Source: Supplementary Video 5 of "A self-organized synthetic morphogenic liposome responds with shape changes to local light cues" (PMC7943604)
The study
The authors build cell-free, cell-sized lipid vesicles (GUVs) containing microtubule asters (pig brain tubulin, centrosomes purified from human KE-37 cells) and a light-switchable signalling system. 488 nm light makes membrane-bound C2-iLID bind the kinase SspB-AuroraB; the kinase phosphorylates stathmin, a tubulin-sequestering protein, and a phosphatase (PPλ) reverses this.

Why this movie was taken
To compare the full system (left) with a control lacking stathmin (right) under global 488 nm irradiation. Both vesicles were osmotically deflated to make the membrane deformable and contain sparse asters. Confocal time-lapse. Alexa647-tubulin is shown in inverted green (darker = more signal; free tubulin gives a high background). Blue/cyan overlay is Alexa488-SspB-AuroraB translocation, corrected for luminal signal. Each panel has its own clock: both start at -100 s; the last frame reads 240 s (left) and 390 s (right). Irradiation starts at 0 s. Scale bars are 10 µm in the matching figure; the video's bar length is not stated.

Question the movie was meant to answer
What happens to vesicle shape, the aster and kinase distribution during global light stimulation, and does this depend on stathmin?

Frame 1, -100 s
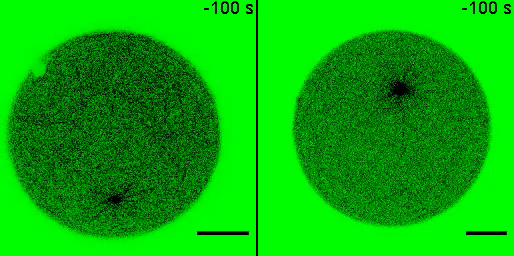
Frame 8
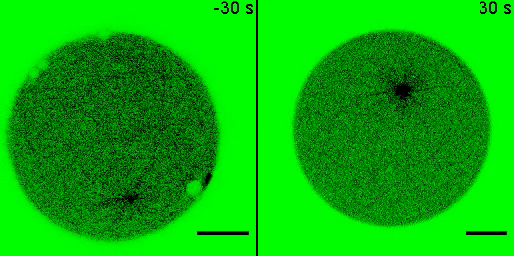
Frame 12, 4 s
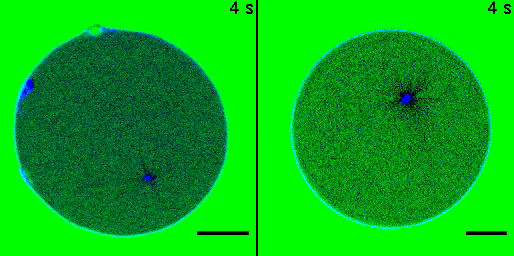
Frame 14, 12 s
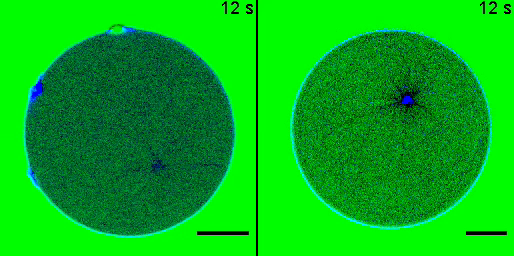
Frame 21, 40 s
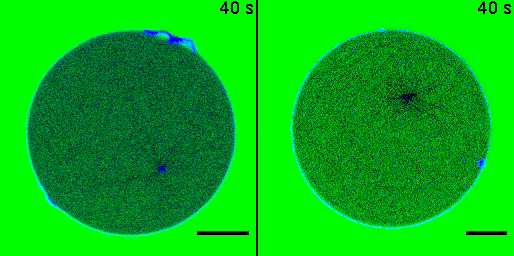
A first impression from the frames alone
Abrupt lurch at light onset: vesicle and centrosome both jump within about 16 s, then stop. Seen: the vesicle outline holds its position to within well under 1 µm from -100 to -10 s. It then shifts about 3.5 µm sideways between -10 and 12 s and barely moves laterally from 16 to 90 s. Over the same seconds the centrosome moves about 3.5 µm toward the vesicle centre in this slice, then stalls until 40 s. The control outline does not move at 0 s. The notes call this drift, but it is a single episode that begins with irradiation and ends within seconds. The centrosome and the wall aggregates do not move like a rigid in-plane rotation: the centrosome goes sideways and inward while the lateral aggregate slides the other way round. Inference: a light-triggered internal flow, release of adhesion to the substrate (rolling), a membrane-tension change as kinase loads, or a first push by microtubules out of plane. The long filament seen at 12 s reaches the wall the centrosome is moving toward, so pushing by that filament would act the wrong way. A stage or focus disturbance when the acquisition mode changes is the main mundane alternative. A stage shift alone would not move the centrosome relative to the membrane.

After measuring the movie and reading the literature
Vesicle and its aster lurch at light onset
Around the moment the blue light came on, one of seven artificial cells examined slid sideways about 3.5 µm while its aster moved about 6.5 µm relative to it; the cause is untested, and the source paper plots the shift without comment.

What could not be tested comes first: this movie shows no fixed debris or neighbours, and no recording has the acquisition switch without 488 nm light in the full system. The cause of the lurch is open.

The lurch itself is in the pixels, in 1 of 7 vesicles. The full-system vesicle keeps its centre within 0.7 µm for 100 s, then slides 3.5 µm, almost all between 0 and 8 s, and stays there. The stathmin-free panel does not move. Frame 12 is sheared from top to bottom as a moving object scanned line by line would be, so I infer motion during imaging, though a brief shape change is not excluded.

The aster moves further than first described: 9.2 µm in the lab frame and 6.5 µm relative to the vesicle by 16 s, about 3.3 µm of it inward. Rim aggregates turn only 4-8° while the centrosome turns about 30°, so neither in-plane rigid rotation nor a stage shift alone explains it. But the aster's largest step, 2.55 µm, lies between -10 and 0 s, across the acquisition switch and before the outline moves. The event is not cleanly downstream of light. In 4 of 7 vesicles the outline step across that switch exceeds every earlier one, which suggests an unrecorded pause or plane change; in 3 of 7, including the control, it does not.

The slide repeats in 0 of 5 other movies. A fast centrosome shift clearly beyond the pre-light range appears in 2 of 5 (Videos 3 and 6), inward in one and outward in the other, and not at the second light onset in Video 6. The mean in Fig. 6d overlaps control in the first tens of seconds.

I favour a one-off shift of a loosely tethered vesicle carrying a weakly anchored aster (about 0.5). Vesicles are held by biotin-streptavidin, and light onset also changes interval and scanning; later frames show abrupt plane changes; a stathmin-free vesicle also drifts in Supp. Fig. 8e. Against this, the control had the same switch and stayed still, and the timing is striking. Microtubule pushing could contribute to the aster part. Adhesion release is possible but has no second case.

The paper plots the event in Fig. 6b without comment in the passages read; its displacement measure removes the slide. The nearest opened work, light-guided GUV motility, uses external adhesion over minutes. Real, single-case, already plotted: low interest.

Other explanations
1. Light-driven microtubule growth pushing the centrosome (about 0.2 for the centrosome part). For: Videos 3 and 6 show faster centrosome motion after first light; control does not. Against: inward in Videos 3 and 5, outward in Video 6; Fig. 6d mean overlaps control in the first tens of seconds; internal pushing alone does not translate a whole vesicle; the largest step lies at or before t=0.
2. Light-triggered adhesion release or tension change as kinase loads (about 0.1). For: outline moves just after the first 488 nm frame, decays, slice radius shrinks slightly (106.4->104.0 px). Against: 0 of 5 other movies; the control recruits kinase and does not move.
3. Pure stage or focus artefact (about 0.15). For: acquisition switch; abrupt plane changes later; switch steps elevated in 4 of 7. Against: relative centrosome movement; smooth decay; shear in frame 12; control unmoved.
4. Heating or convection (under 0.05): a reviewer raised heating; authors answer negligible visible-light heating and unresponsive stathmin-free controls.
Unresolved: the centrosome goes toward +x in the lab frame in Videos 3, 4, 5-left and 6 (4 of 6 full-system). It could be chance or a shared set-up bias.

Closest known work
PMC7943604 (source, opened): same vesicle; reports more centrosome displacement after light and plots the slide without comment. PMC12378535 (opened, passages): deflated GUVs move under local 488 nm light through iLID-SspB adhesion on the outside of the vesicle, with adhesion growing over minutes; here iLID is inside, light is global and motion lasts seconds. PMC6301914 and PMC8323123 appeared in searches only, not opened. What is left as new: only the timing and size of one uncommented event.

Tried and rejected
Spliced frame or tracking failure: outline moves progressively over frames 11-15 with shear in frame 12. In-plane rigid rotation: rejected by rim features. Stage motion: not testable in this movie; background registration of transmission panels in Videos 7-8 gave mostly low correlations and cannot be read. General vesicle response to light: 0 of 5 other movies. Later light onsets in Video 6: second gave slow drift only; tracker fails at some late frames. First script failed on import.

